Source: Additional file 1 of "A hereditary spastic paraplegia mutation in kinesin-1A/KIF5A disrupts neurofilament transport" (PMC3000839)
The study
The authors culture cortical neurons from newborn mice, label their neurofilaments (the intermediate filaments of neurons) with a fluorescent protein, film the axons, and test how a patient mutation in the motor protein kinesin-1A (N256S) bears on neurofilament transport.

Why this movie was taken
It is an example of the basic preparation, a neuron expressing GFP-NFM, with no added kinesin mentioned in the caption. GFP-NFM is GFP fused to neurofilament protein M; it incorporates throughout all the neurofilaments, so bright signal along the axon marks neurofilaments. The neurofilament array in these axons is discontinuous, with stretches the authors call gaps. Single panel, greyscale, epifluorescence, 100x objective, neurons 8 to 12 days in culture. Proximal (towards the cell body) is left, distal is right. Field 67 µm wide (about 0.13 µm per pixel). The methods give one-second exposures every 4 s; playback is 40 times real time. Focus was occasionally adjusted by hand during filming. No clock or scale bar is printed.

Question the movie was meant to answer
What do the labelled neurofilaments in this axon do over time?

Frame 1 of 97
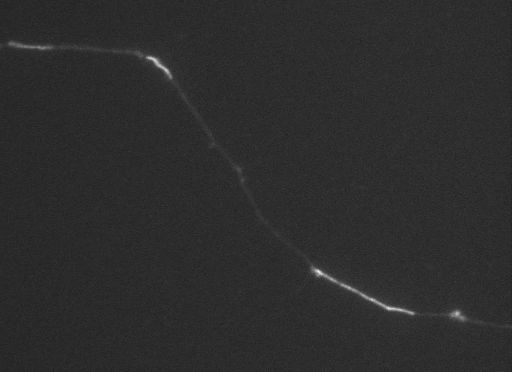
This axon carries its neurofilaments as a sparse, interrupted array, which is what lets individual polymers be followed. Neurofilaments are long, flexible, apolar polymers that space and support the axon's interior, and GFP-NFM incorporates along their whole length. From other work, they are also cargoes: kinesin-1 carries them toward the axon tip and dynein toward the cell body along microtubules, in fast bouts separated by pauses of seconds to more than an hour, so their average transport is slow (PMC9410771). A filament entering a gap can be seen against an almost empty background, and the film will test whether these polymers move, in which direction and how often they stop.

At this moment the array is split into pieces. A bright stretch about 4.5 µm long lies at the axon's proximal bend, with a fainter stretch nearer the cell body. Distally, a continuous stretch of about 14 µm probably holds one long filament or several overlapping ones, and a small bright swelling beyond it may hold a folded or bunched filament. Between bend and distal stretch the axon continues for about 30 µm with only faint signal, probably unassembled GFP-NFM filling the cytoplasm, so this is a gap in the neurofilaments and not a break in the axon. One frame cannot show which polymers are moving.

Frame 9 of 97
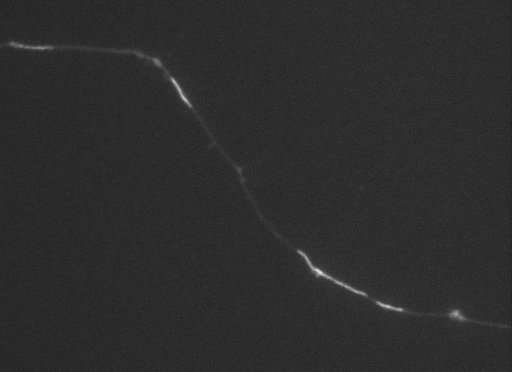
Neurofilaments are now moving in both directions in the same axon, as expected if kinesin and dynein can both engage these polymers. The bend piece behaves as a single filament. It stays put for about 16 s, then travels distally into the gap, covering about 4.4 µm in the next 16 s (roughly 0.3 µm/s) while keeping its length of about 4.5 µm. That is transport rather than growth, since its trailing end advances with its leading end and leaves only faint signal at the bend. Kinesin-1 on microtubules probably pulls it.

The distal stretch held two overlapping filaments. For the first 8 s its distal end retreats about 2 µm, its total span shrinks, and a brighter segment of added GFP-NFM signal grows within it, so a filament of about 4 µm is sliding onto its longer neighbour. In the next 4 s the longer filament, about 11 µm, jumps about 3 µm toward the cell body (0.8 µm/s), the added signal disappears and a dark break opens between them. The shrinking span and added signal show two polymers sliding off one another, so severing need not be invoked; dynein probably drives both moves. Both pieces then nearly stop. The most proximal stretch and the distal swelling stay still, so movement starts and stops filament by filament, not as bulk flow.

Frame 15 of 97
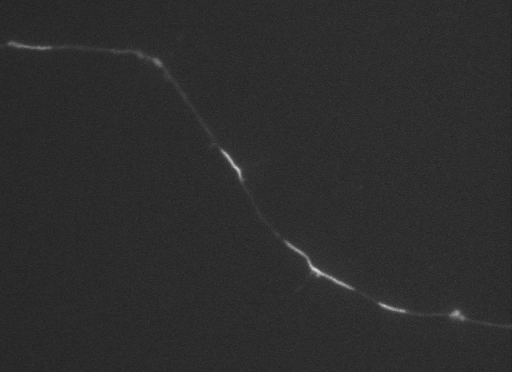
The first filament is in a sustained anterograde run, carried about 11 µm further into the gap in 24 s (about 0.5 µm/s on average). Its speed varies: it creeps at first, covers nearly 4 µm in a single 4 s interval (close to 1 µm/s), slows, then speeds up again. Both ends advance and its length stays at 4.5 to 5 µm, so this is still transport of an assembled polymer. Kinesin-1 is the likely motor; the speed changes may reflect drag, brief detachment or opposing dynein, which the film cannot separate.

The longer distal filament resumes its retrograde movement after a pause, shifting about 2 µm toward the cell body, mostly in one short step. Its proximal end moves first and its distal end follows a frame later, perhaps because pulling near the leading end takes up slack. Its distal neighbour hardly moves, so the break between them widens to nearly 4 µm: they now behave as separate polymers. The most proximal stretch and the distal swelling remain still.

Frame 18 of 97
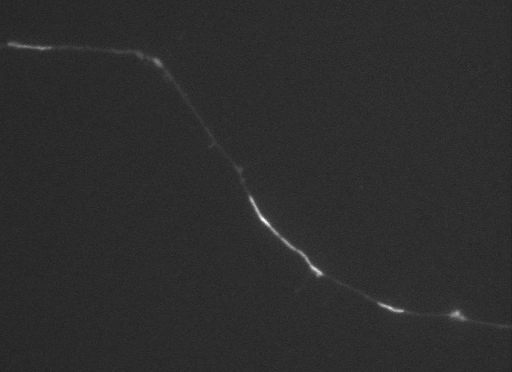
Two neurofilaments have now met head-on, travelling in opposite directions through the same narrow axon. The first keeps running anterograde, covering about 3.6 µm and then 3 µm in successive 4 s intervals (0.8 to 0.9 µm/s) at constant length. In the last 4 s its trailing end slows to roughly 0.5 µm. Meanwhile the long filament, almost still for 4 s, resumes its probably dynein-driven run, its distal end retreating about 1.7 and then 2.5 µm.

The 1.4 µm space between them closes, and a brighter segment about 2 µm long appears where they meet. Their combined span of about 14 µm is shorter than their summed lengths, so the polymers are lying side by side; end-to-end joining would not give this. The slowing may reflect interference from the oncoming filament or an ordinary pause.

Behind the long filament, the break widens to about 8 µm. Its distal neighbour buckles slightly without clear net travel, perhaps under weak or opposing motor forces.

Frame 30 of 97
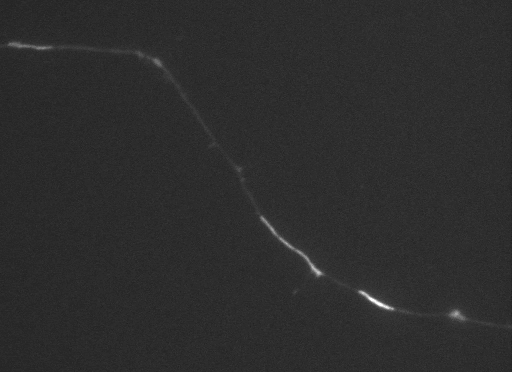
The first filament has passed right along the long one and emerged beyond it, so crowding did not trap it, and the two had overlapped without lasting end-to-end joining. Where they overlap the GFP-NFM signal adds, and this bright segment slides along the long filament. The first filament then reappears alone in the break, still about 4.5 µm long. It creeps at about 0.2 µm/s for the first 16 s of full overlap, then speeds up to 0.5 to 0.7 µm/s while still lying wholly over the long one. Overlap may add drag, but it does not by itself set the pace of probable kinesin-1 transport.

The long filament finishes its retrograde movement, reverses, moves about 2.5 µm distally over roughly 20 s, then stops. Its length stays near 11 µm, so it is not growing. Engaged motors may have switched from dynein to kinesin, or the passing filament may have dragged it. If it was dragged, that happened mainly while the first filament crept: the long one comes to rest as its passenger runs fastest.

The distal neighbour steps about 1 µm toward the cell body, then mostly pauses. The first filament now lies over it, making one bright segment of just over 5 µm.

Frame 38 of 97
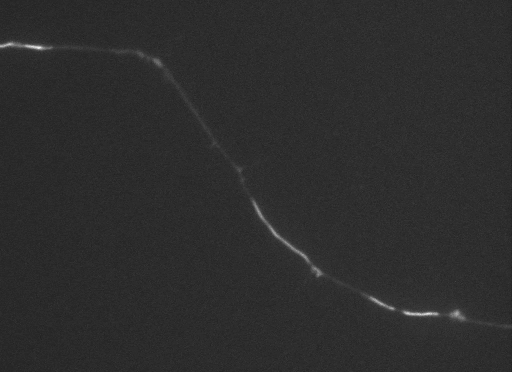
Neurofilaments keep alternating between runs and pauses. The first filament creeps almost 2 µm over its nearly stationary distal neighbour, halts there for about 8 s, then runs about 4 µm in the next 8 s (around 0.5 µm/s) and stops again just short of the swelling. As it leaves, the overlap's signal separates into two dimmer pieces, 4.7 and 3.7 µm long. The two filaments therefore overlapped without joining, and the pause may mean kinesin disengaged or met resistance.

The long filament wavers about 1 µm each way, then its proximal end jumps nearly 3 µm toward the cell body in 4 s. Its distal end retreats less, probably about 2 µm, clearing the small knob and its side process; dynein pulling near the leading end, straightening slack, would fit.

Two more polymers now enter from the cell-body side and move anterograde over the most proximal stretch, adding to its brightness. The added signal stalls for about 8 s, then a short piece of about 2.5 µm steps almost 3 µm distally and pulls away from a second bright piece that still reaches back out of the field. This stretch's distal limit stays put, so the resident filament is probably still paused.

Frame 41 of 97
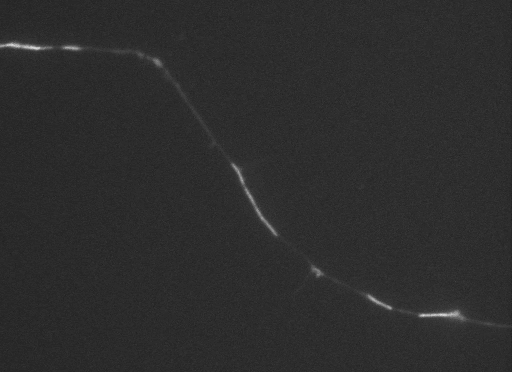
A short neurofilament now leaves the most proximal stretch and enters the gap ahead of it. About 2.4 µm long, it emerges as a separate piece within one 4 s interval, its leading end advancing roughly 3.5 to 4 µm (about 0.9 µm/s), probably carried by kinesin-1. As it goes, the distal tip of the stretch dims but stays in place, so the bright segment there was a mobile polymer overlying a resident one. The remaining stretch is still bright, so it probably holds more than one filament.

The long filament makes a sustained retrograde run of about 5.5 µm in 12 s, slowing from roughly 0.65 to 0.25 µm/s. Both ends travel similar distances at a constant 11 µm length, so the whole polymer moves, probably by dynein. Its leading end slows near the next small side process, perhaps through local resistance or motor disengagement.

The first filament pauses about 4 s more, then restarts at 0.2 to 0.3 µm/s, its leading end entering the distal swelling. Its former neighbour remains nearly still.

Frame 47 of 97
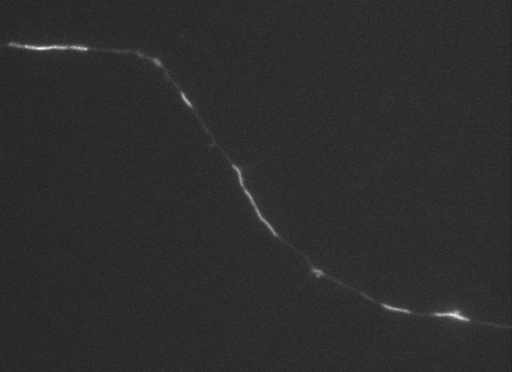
The short filament stays in a nearly uninterrupted anterograde run, covering about 17 to 18 µm in 24 s. Its leading end advances at about 1 µm/s for 8 s, slows to about 0.4 µm/s as it rounds the bend, then recovers to about 0.7 µm/s, its length returning to about 2.3 µm. Kinesin-1 is the likely motor; at the bend, curved microtubules or local material may add drag.

The most proximal stretch now also sends its leading end about 4.5 µm distally. Its trailing end comes into view but then stays put while the stretch lengthens and its tail dims, so overlapping filaments are probably sliding apart; growth is unlikely this fast.

The first filament advances about 2 µm, buckling briefly as its front crosses the swelling, then stalls there. Its former neighbour pauses for 20 s, then steps about 2 µm anterograde in 4 s, against its earlier retrograde steps, so one polymer can reverse. The long filament only flexes beside the side process, without net travel.

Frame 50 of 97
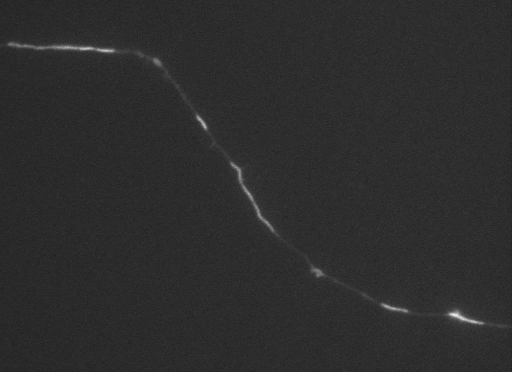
The resident/mobile reading of the most proximal stretch is now better supported: a bright segment about 8 µm long slides some 3.5 µm distally at constant length, leaving a dim tail whose trailing end never moves. Probably one filament is being carried along a paused one. It waits about 4 s, creeps less than 1 µm in the next interval, then covers about 2.5 µm in 4 s (0.6 µm/s), so the polymer restarts abruptly, as if motors engage stochastically.

The short filament does the opposite. It runs about 3.4 µm in 4 s (0.85 µm/s), then stops for 8 s in the open gap, more than 5 µm short of the long filament. Its pause therefore needs no collision; kinesin disengagement or a local obstacle would suffice.

The long filament slips 1 to 1.5 µm toward the cell body in 4 s, then drifts most of the way back, consistent with a brief retrograde pull and recoil or opposing motors.

The first filament frees itself from its stall, creeping about 2 µm distally through the swelling at 0.15 to 0.2 µm/s. Its former neighbour pauses again.

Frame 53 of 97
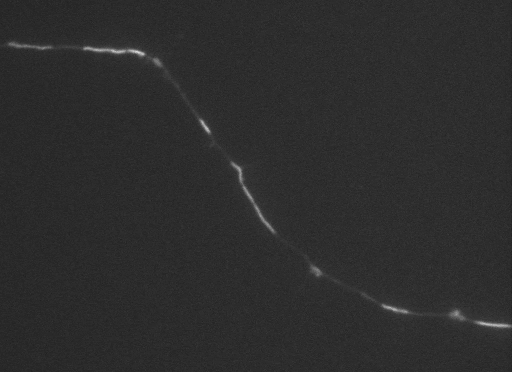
The mobile filament in the most proximal stretch now separates fully from its resident partner, confirming two overlapping polymers rather than one growing filament. The resident stays fixed and shows its own length, about 5.7 µm. The mobile one keeps its 8 µm length while its trailing end pulls away, so the dark break between them grows from about 1 to 4 µm. It advances about 1 µm in each of two 4 s intervals, then about 2 µm in the third (0.5 µm/s), reaching the bend, probably under kinesin-1.

The first filament pauses at the swelling for 4 s, then jumps about 2.3 µm in 4 s (0.6 µm/s) and clears it, advancing about 1 µm more to the edge of the field. Fainter signal remains in the swelling, so this structure holds its own GFP-NFM and delayed the filament only briefly, if at all.

The short filament creeps about 0.7 µm, then stops again. The long filament loses a distal kink without net travel, probably as tension along it shifts; the first filament's former neighbour stays paused.

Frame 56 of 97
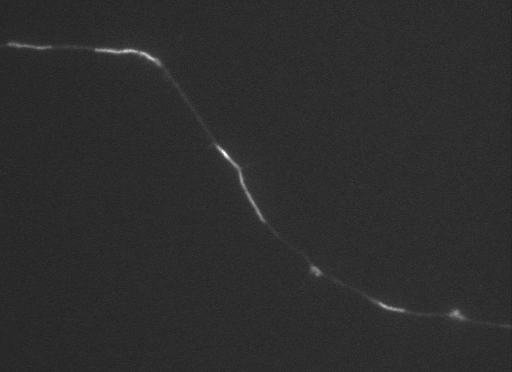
The short filament and the long filament now meet head-on, so this axon repeats the earlier encounter with a new partner. For 8 s they are still about 4 µm apart: the short one creeps 1.3 µm distally while the long one drifts only about 0.5 µm. Both then run in the same 4 s interval, about 2.5 µm each in opposite directions (0.6 µm/s), probably under kinesin-1 and dynein respectively. Their GFP-NFM signals add where they touch, and their combined span of about 12 µm is shorter than their summed lengths, so they overlap by roughly 1.5 µm. Both restarted before contact, so contact did not trigger it.

The first filament's trailing end leaves the field within 4 s, moving at least 4 µm (about 1 µm/s), its fastest run seen.

The mobile proximal filament pauses 4 s, then advances about 1.5 µm. Its trailing end then stops while its front pushes further around the bend, probably straightening slack. The resident filament stays paused; the first filament's former neighbour shifts about 0.5 µm retrograde.

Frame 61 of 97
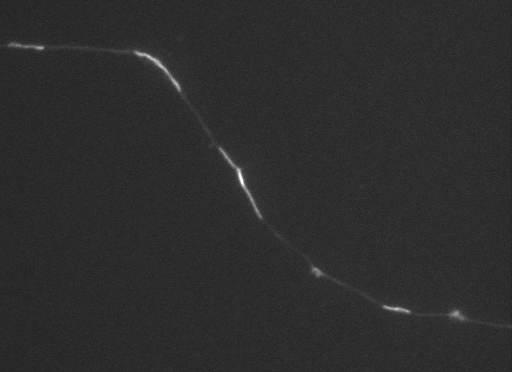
The short filament slides along the long one after their meeting, so this second encounter again leads to passing rather than joining. In the first 4 s it shifts about 1.5 µm distally while the long filament moves distally about 0.8 µm beneath it. It then runs about 2.3 µm in 4 s (0.6 µm/s, probably under kinesin-1), its added signal moving into the long filament's middle. There it pauses for 12 s near the side process while the long filament slips back about 1 µm, so the two are not rigidly coupled. The long filament's small reversal may reflect dragging by its passenger, or alternating motors.

The mobile proximal filament rounds the bend like an inchworm. Its tail advances about 2 µm in 4 s while its front gains only about 1 µm, then after a pause the front jumps 2.6 µm. Motors probably pull at different points along a flexible polymer.

The resident filament's distal tip draws back about 1 µm and brightens, while the signal lost from the tip roughly reappears just behind it, so the end has probably folded back rather than disassembled. The first filament's former neighbour moves almost 2 µm distally, returns about half, then stops.

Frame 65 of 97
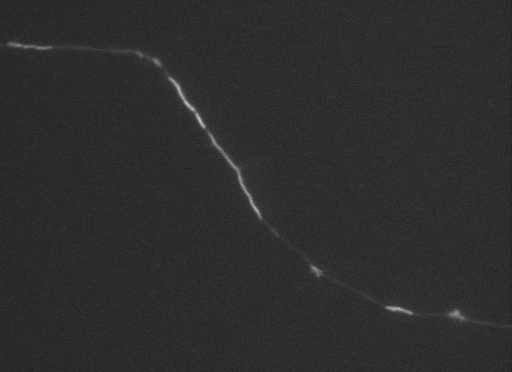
The short and long filaments finish passing by moving in opposite directions. The short one stays paused for about 8 s, then runs about 2 µm distally in 4 s (0.5 to 0.6 µm/s), and its added signal moves toward the long filament's distal half. In the next 4 s that added signal disappears, and the combined span grows from about 11 to 13.5 µm by extending only toward the cell body. A 2.6 µm gain matches the short filament's length, so the long filament probably slid retrograde under dynein while kinesin-1 carried the short one to its distal end, leaving them nearly end to end. The next frames should show whether they separate.

The mobile proximal filament clears the bend, still about 8 µm long. It advances about 1 µm per 4 s, then about 2.5 µm in the last interval (0.6 µm/s), while the long filament's proximal end comes about as far to meet it. Less than 1 µm now separates them, so another head-on contact is imminent. Only weak, stationary signal remains at the bend.

The resident filament's tip extends about 1 µm again and dims, as unfolding would predict. The first filament's former neighbour barely moves.

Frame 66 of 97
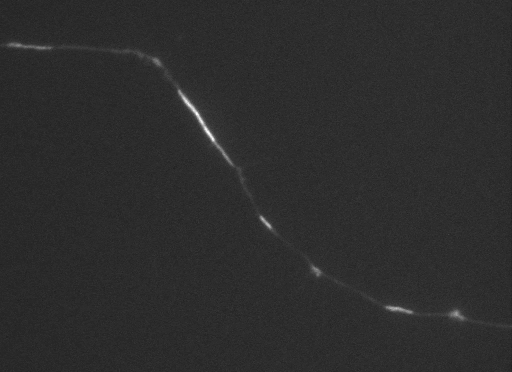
The short and long filaments now separate, confirming that they passed without joining. The short one emerges alone at its usual 2.3 µm, its front about 2 µm further distally in this 4 s interval (0.5 µm/s, probably under kinesin-1). Dark axon about 7 µm long now lies behind it, mostly because the long filament has run the other way. If the two were end to end before, the long filament's distal end retreated about 5 µm past the side process (roughly 1.3 µm/s), faster than any run noted so far and probably driven by dynein.

That run carries the long filament head-on into the mobile proximal filament, which itself advances about 2 µm at constant length. Their GFP-NFM signals add over about 6 to 7 µm, and their combined span of 12 µm is far below their summed 19 µm, so these two also slide side by side. Both have straightened, perhaps under motor tension.

The resident filament and the first filament's former neighbour remain paused.

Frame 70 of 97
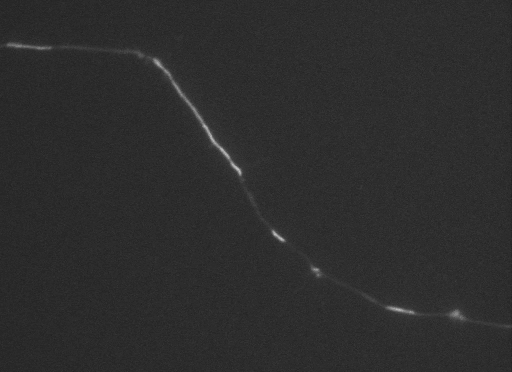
The mobile proximal filament and the long filament slide almost completely past each other within 16 s, the third head-on encounter here to give passing rather than lasting joining. At first both drift about 1 µm distally, perhaps because the mobile filament drags its partner or both engage kinesin. The long filament then reverses, and their combined span shrinks to 11 µm, its own length, so the 8 µm mobile filament lies wholly alongside it. The span next grows to 14 and then nearly 19 µm as the added GFP-NFM signal shortens and vanishes. Since 19 µm is their summed length, they now lie nearly end to end. The long filament's proximal end retreats at about 0.5 µm/s for 8 s, speeds up to nearly 0.8 µm/s and reaches the bend, probably under dynein, while the mobile one's front advances about 2 and then 1.4 µm, probably under kinesin-1.

The short filament waits 4 s, then creeps about 2.5 µm distally, bending before it straightens, as if pulled unevenly or meeting resistance. The resident filament and the first filament's former neighbour stay paused.

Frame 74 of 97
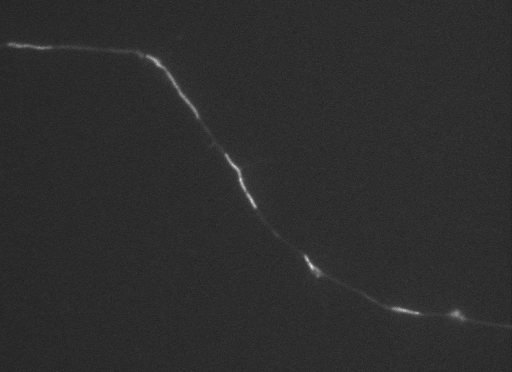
The mobile proximal filament and the long filament now part cleanly, confirming that they passed each other without joining. Within 4 s a gap of nearly 2 µm opens between them, and it grows to about 6 µm. The mobile filament, still about 8 µm long, does most of this separating. Both its ends move distally by roughly 1 to 2 µm per 4 s (about 0.3 to 0.4 µm/s), bending as it passes the side process, probably under kinesin-1. The long filament, unchanged at 11 µm, slips only about 1 µm further toward the cell body at the bend, then stops. Its fast retrograde run therefore ends after its partner has passed; dynein disengagement or extra drag at the bend could explain that.

The short filament, which was creeping, speeds up to about 0.5 µm/s, then slows slightly and curves before its front reaches the small stationary knob further along the axon. The curve suggests the tip meets resistance while motors push from behind.

The resident filament stays paused; the first filament's former neighbour creeps about 0.5 µm distally.

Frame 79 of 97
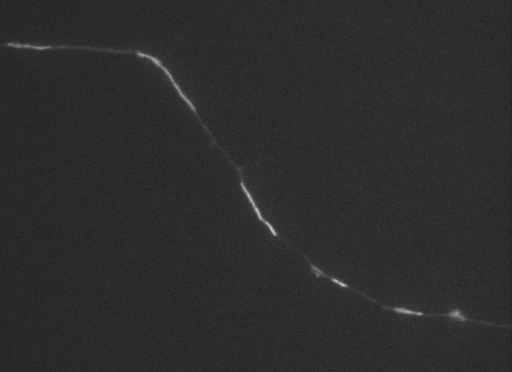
The short filament negotiates the small stationary knob and gets free, so this structure slows transport without stopping it. For 4 s the filament barely advances. It then lies inside the knob for two frames as a compact, brighter patch less than its full length, so it is probably folded or bunched there; tilting out of the focal plane could also shorten it. It next opens out distally, its front advancing about 1.6 µm in each of two 4 s intervals (0.4 µm/s, probably under kinesin-1), and leaves at its usual length of just over 2 µm. The knob keeps its own dimmer signal.

The mobile filament follows at constant length. It advances about 0.8 µm, nearly stalls for 8 s with its rear still bent at the side process, then runs at 0.35 to 0.4 µm/s. Its rear straightens as a new kink forms nearer the front, suggesting uneven pulling or drag.

The long filament takes one retrograde step of about 1 µm, probably under dynein, then stops at the bend. The resident filament and the first filament's former neighbour stay essentially paused.

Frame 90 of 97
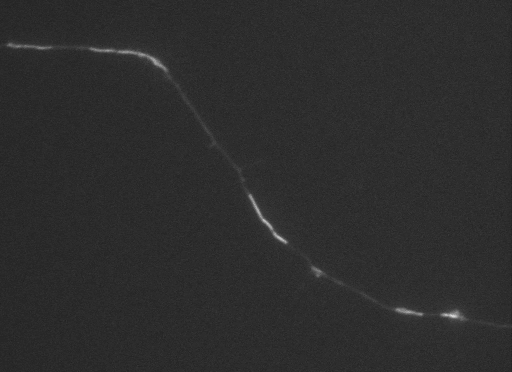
The short filament now overtakes the first filament's former neighbour, as the first filament did earlier, so passing does not require two polymers to move in opposite directions. It advances at about 0.45 µm/s for 8 s, slows to under 0.2 µm/s as it nears the neighbour, then speeds up to about 0.5 µm/s. Its added GFP-NFM signal moves from the neighbour's proximal to its distal part within 4 s and rests there about 4 s. The short filament then emerges alone at its usual length and reaches the distal swelling. The neighbour does not shift, so the probable kinesin-1 motors carried only one of the two.

The long filament rests at the bend for about 28 s, then resumes retrograde movement, about 1.5 µm in 8 s and then nearly 5 µm in the next 8 s (0.6 µm/s), still 11 µm long. The bend therefore did not trap it; dynein probably re-engaged. It is now about 5 µm from the still-paused resident.

The mobile filament stalls for most of this interval, flexing, then advances nearly 2 µm.

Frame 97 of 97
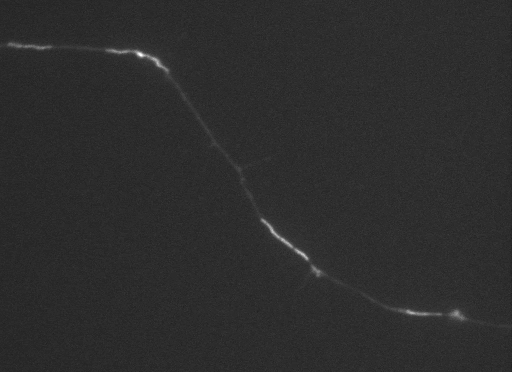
The axon ends the recording as it began, with some neurofilaments running and others paused. The short filament crosses the distal swelling without stopping, at about 0.5 µm/s, leaving the swelling's own signal behind. It runs on at up to 0.7 µm/s, pauses about 8 s with its rear still in view at the field edge, then exits, completing a net anterograde passage probably powered by kinesin-1.

The long filament's retrograde run stalls at the bend. Its distal end stays put while its proximal end slips back about 2 µm distally overall, with some wavering. The filament becomes wavy and a bright spot forms while its total GFP-NFM signal hardly changes, so it is buckling or folding rather than depolymerizing; opposing motors or released tension could do this.

The first filament's former neighbour, paused at first, sends its front about 2.5 µm distally while dim signal remains at its old rear. Its total signal also hardly changes, so it may be a folded polymer opening, or two overlapping ones sliding apart.

The mobile filament advances about 3.5 µm in steps, pausing midway, and nears the knob. The resident stays paused.

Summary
GFP-NFM marks neurofilaments scattered along an axon whose array has gaps. They behave as assembled cargoes, probably pulled along microtubules by kinesin-1 distally and dynein proximally. A 4.5 µm filament left the bend after about 16 s, passed the oncoming 11 µm filament (68 to about 110 s), overtook a nearly stationary neighbour (by 144 s) and exited distally by 216 s. A 2.4 µm filament emerged from the proximal stretch by 160 s, and an 8 µm filament parted from a resident one by about 200 s. Each then passed the 11 µm filament, separating from it by 260 s and 280 s respectively. The short filament squeezed through a knob (about 300 to 312 s), overtook the same neighbour and exited by 384 s. The long filament travelled about 40 µm toward the cell body, averaging 0.1 µm/s despite runs up to about 1.3 µm/s. It ended wavy at the bend. Filaments mostly kept their lengths, and the long and 8 µm filaments also carried their own dim interruptions in the label with them, so this was transport, not growth. The resident showed no net travel for 384 s.

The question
The labelled neurofilaments move rapidly but intermittently and in both directions, each starting and stopping on its own. Runs mostly reached 0.3 to 1 µm/s, broken by pauses from 4 s to minutes. The movie answers this clearly for this axon. Frames 1 to 18 show opposite movement of the first and long filaments, frames 41 to 53 show running and stopping in open gaps, and frames 66 to 74 show opposing filaments separating. Brief reversals appear around frames 30 and 47. The label pattern of the long and 8 µm filaments stays in the same order after they pass, which supports their identities. The identities of overlapping pieces in the proximal stretch and the distal neighbour are less certain. The movie does not identify the motors, test the N256S mutation, or give representative rates, because it follows only about six filaments for 6.4 minutes.

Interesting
1. Three head-on encounters ended in passing, without lasting joining. So did overtakings: the first and short filaments each overtook the same neighbour, and the short and 8 µm ones slid off the resident. Parallel microtubule tracks or weak contacts between filaments could allow this. I am confident of the passing, unsure of the cause. Two-colour filaments with labelled microtubules, followed by electron microscopy, would test it.

2. The ends of one filament often moved at different times, with inchworming at the bend (frames 56 to 61) and buckling (frame 97). Brightening without loss of total signal fits folding at the resident's tip and in the long filament. Several motors may pull at different points along a flexible polymer. I am fairly sure of the shapes, less of the motors. Faster imaging with labelled kinesin and dynein, or partial dynein inhibition, would test it.

3. Filaments kept distinct habits: the long one went mainly retrograde, the short and 8 µm ones anterograde, and the resident stayed paused. Each may carry a lasting motor or phosphorylation state, but with so few filaments chance is possible. Tracking many filaments for longer, with photobleached marks for identity and kinase inhibitors, would test it.

